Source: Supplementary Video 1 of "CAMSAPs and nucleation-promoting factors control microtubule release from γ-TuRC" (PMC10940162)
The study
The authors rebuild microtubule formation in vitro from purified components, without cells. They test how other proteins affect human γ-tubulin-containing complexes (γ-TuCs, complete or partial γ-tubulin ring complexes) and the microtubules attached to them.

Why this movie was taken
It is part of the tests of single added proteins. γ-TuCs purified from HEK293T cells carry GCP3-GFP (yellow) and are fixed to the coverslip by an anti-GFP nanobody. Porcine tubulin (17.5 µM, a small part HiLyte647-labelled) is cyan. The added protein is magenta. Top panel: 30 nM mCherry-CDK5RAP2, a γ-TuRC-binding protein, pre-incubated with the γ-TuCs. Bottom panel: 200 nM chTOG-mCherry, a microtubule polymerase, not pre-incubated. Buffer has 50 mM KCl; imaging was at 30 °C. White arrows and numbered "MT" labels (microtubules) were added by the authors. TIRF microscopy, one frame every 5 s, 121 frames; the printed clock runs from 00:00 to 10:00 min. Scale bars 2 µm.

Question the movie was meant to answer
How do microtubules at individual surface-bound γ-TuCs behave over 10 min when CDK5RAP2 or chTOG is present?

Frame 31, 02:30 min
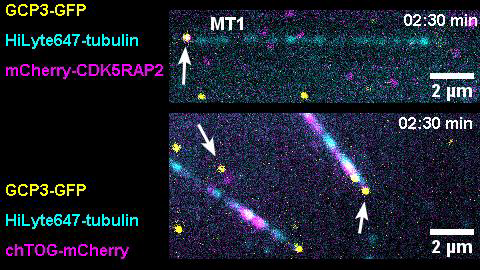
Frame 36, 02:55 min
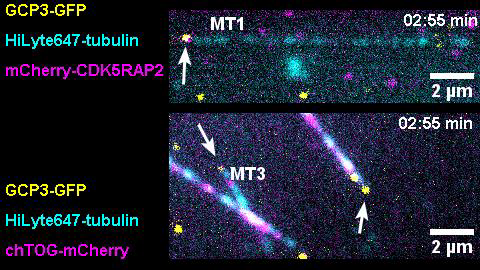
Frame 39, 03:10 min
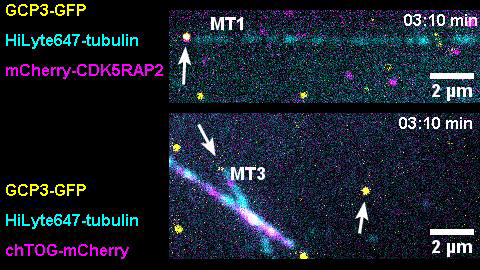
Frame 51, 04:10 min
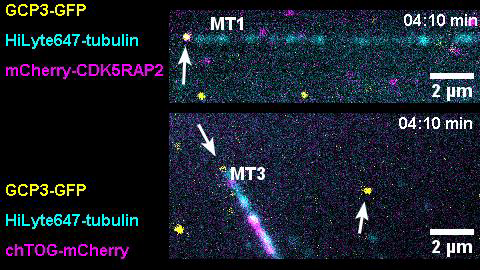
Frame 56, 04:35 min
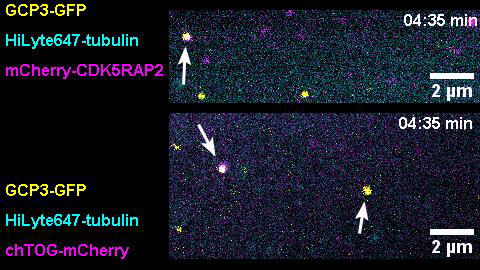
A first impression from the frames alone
A chTOG- and tubulin-rich spot stays on MT3 after the crossing partner has gone. Seen: a bright chTOG plus tubulin spot marks the contact between MT3 and the crossing microtubule. After that microtubule is lost (by 04:10), the spot remains at the same place on MT3 at 04:15 and 04:30. Summed signal from two overlapping lattices therefore cannot explain all of it. A chTOG patch also marked the MT1 crossing at 00:00-00:50. Established: in other work, lattice damage at crossovers can be repaired by incorporation of new tubulin. Inference: chTOG may gather at contacts and bridge filaments, or bind damaged or repaired lattice, or a partner fragment may remain stuck there. MT3 vanishes by 04:35, so the spot gives no lasting rescue.

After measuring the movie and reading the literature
ChTOG spot lingers briefly, but wanders along microtubule
In the one crossing examined closely, the bright spot left behind is a fixed tubulin speckle overlaid by a mobile patch of chTOG that was already on the other microtubule before the two touched, so it is no evidence of damage or repair, although weak holding of chTOG patches at crossings is not excluded.

What could not be tested comes first: display clipping rules out the excess-over-two-lattices test, low tubulin labelling would hide a small repair, and no control for chance overlap of patches with crossings was run.

The chTOG panel shows MT3 growing from a surface γ-TuC and crossing a microtubule that itself carries GCP3-GFP at one end. The reader saw a chTOG-plus-tubulin spot at the contact and again after the partner vanished, and proposed gathering at contacts or binding to damaged or repaired lattice.

Part is real, in this one event. With the partner gone, red at the site is 181 and 202 in frames 51-52, so overlap alone cannot explain it. But the patch pre-dates contact: red is 224 at frame 30, while MT3 first appears at frame 32. It came in with the partner at frames 26-29. It also does not stay put. In frames 51-55 the tubulin peak is fixed at 57-58 px while the chTOG peak goes 60, 60, 74, 80, 59 px; red at the site drops to 92 and 85, then returns to 120. The reader's stills, 52 and 55, skipped that excursion. Tubulin there looks like an ordinary speckle; others on MT3 are comparably bright. Unmixed tubulin did rise 116 to 167 over frames 51-55, but raw green did not climb, so I read that rise as a clipping effect.

Crossing alone is not sufficient to collect chTOG: MT2 crossed a chTOG-bearing filament with red only 41-54, and 0 of 2 crossings in Supplementary Video 2, at a quarter of the dose, show a spot. Against my reading, 4 of 5 main-movie crossings examined do carry a spot, two judged only by eye, and the MT1 patch sat still for most of 12 frames before leaving within about 15 s of release. Weak trapping therefore remains possible (about 15%).

Best account: mobile chTOG patch plus fixed speckle (about 75%). Hand-over from partner to MT3 is inferred from the rise in distal chTOG from 362-865 to about 1200 with tubulin unchanged; a smaller rise at frames 40-42 weakens it.

The paper does not discuss crossings in the passages read, but Fig. 1h and Extended Data Fig. 2e already display mobile chTOG patches beside fixed speckles. Lattice diffusion of XMAP215 and Stu2 is established. The finding is ordinary for MT3; nothing wider is claimed.

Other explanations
1. chTOG prefers, bridges or is trapped at contacts, about 15%. For: chTOG spot at 4 of the 5 main-movie crossings I examined (MT1, MT3, right side frames 76-77, right γ-TuC frames 113-116; the last two by eye only). The MT1 patch is still to about 1-2 px in most of 12 frames and moves off 10-15 s after release. After the frame 76-77 partner goes, chTOG stays on MT4 nearby at frames 78-82. Against: MT2 has none; 0 of 2 in Video 2 at lower dose; the patch pre-exists contact at MT3, and a spot is already at the right γ-TuC at frame 110, before the second microtubule is visible; similar patches occur away from crossings. No random-position control was run, so enrichment is neither shown nor excluded.
2. Lattice damage or repair, about 3-5%. For: unmixed tubulin rises over frames 51-55 (disc 116, 114, 149, 154, 167; strip 1103, 1274, 1225, 1329, 1368). Against: the unmixing understates tubulin when channels clip, this rise mirrors falling chTOG, and raw green does not climb (181, 213, 168, 176, 210); no rescue there. About 3% labelling would hide a small repair patch. Two-colour exchange is the needed test; impossible here.
3. Partner fragment stuck on MT3, about 3%: chTOG moves while tubulin does not; one straight filament remains.
4. Clipped cyan plus magenta displayed as white: contributes to the sharp fixed look, does not create the chTOG.
5. Overlap of two lattices only: excluded for frames 51-52.

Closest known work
Nearest opened: PMC10940162 (source): same assay, kymographs display mobile chTOG lattice patches, no crossing analysis. PMC5999394 (opened by passages): states that Stu2 and XMAP215 diffuse on the lattice via basic regions, citing Brouhard 2008 and Podolski 2014 (not opened), and that free tubulin weakens lattice binding; same behaviour class, no crossings and no patches. Left over as new: only a possible hold or hand-over of chTOG at a crossing, unproven. Abstracts only: PMC7280784 (CLASP and lattice repair), PMC3260198 (GMPCPP islands and rescue; no rescue here), PMC8798045 (SSNA1 detects lattice damage).

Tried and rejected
First kymograph used a wrong anchor (241,209) and was discarded (corrected in 15). Unmixed M=(R+B-G)/2 and C give false holes and trends where channels clip (ring), so raw R and G were used for the verdict (39). Excess over summed lattices: not testable, clipped. Chance of a patch lying at a crossing, and measured time courses for the frame 76-77 and 113-116 crossings: not run, call limit. Eight searches returned no title or abstract on chTOG at crossings; this is not proof of absence.

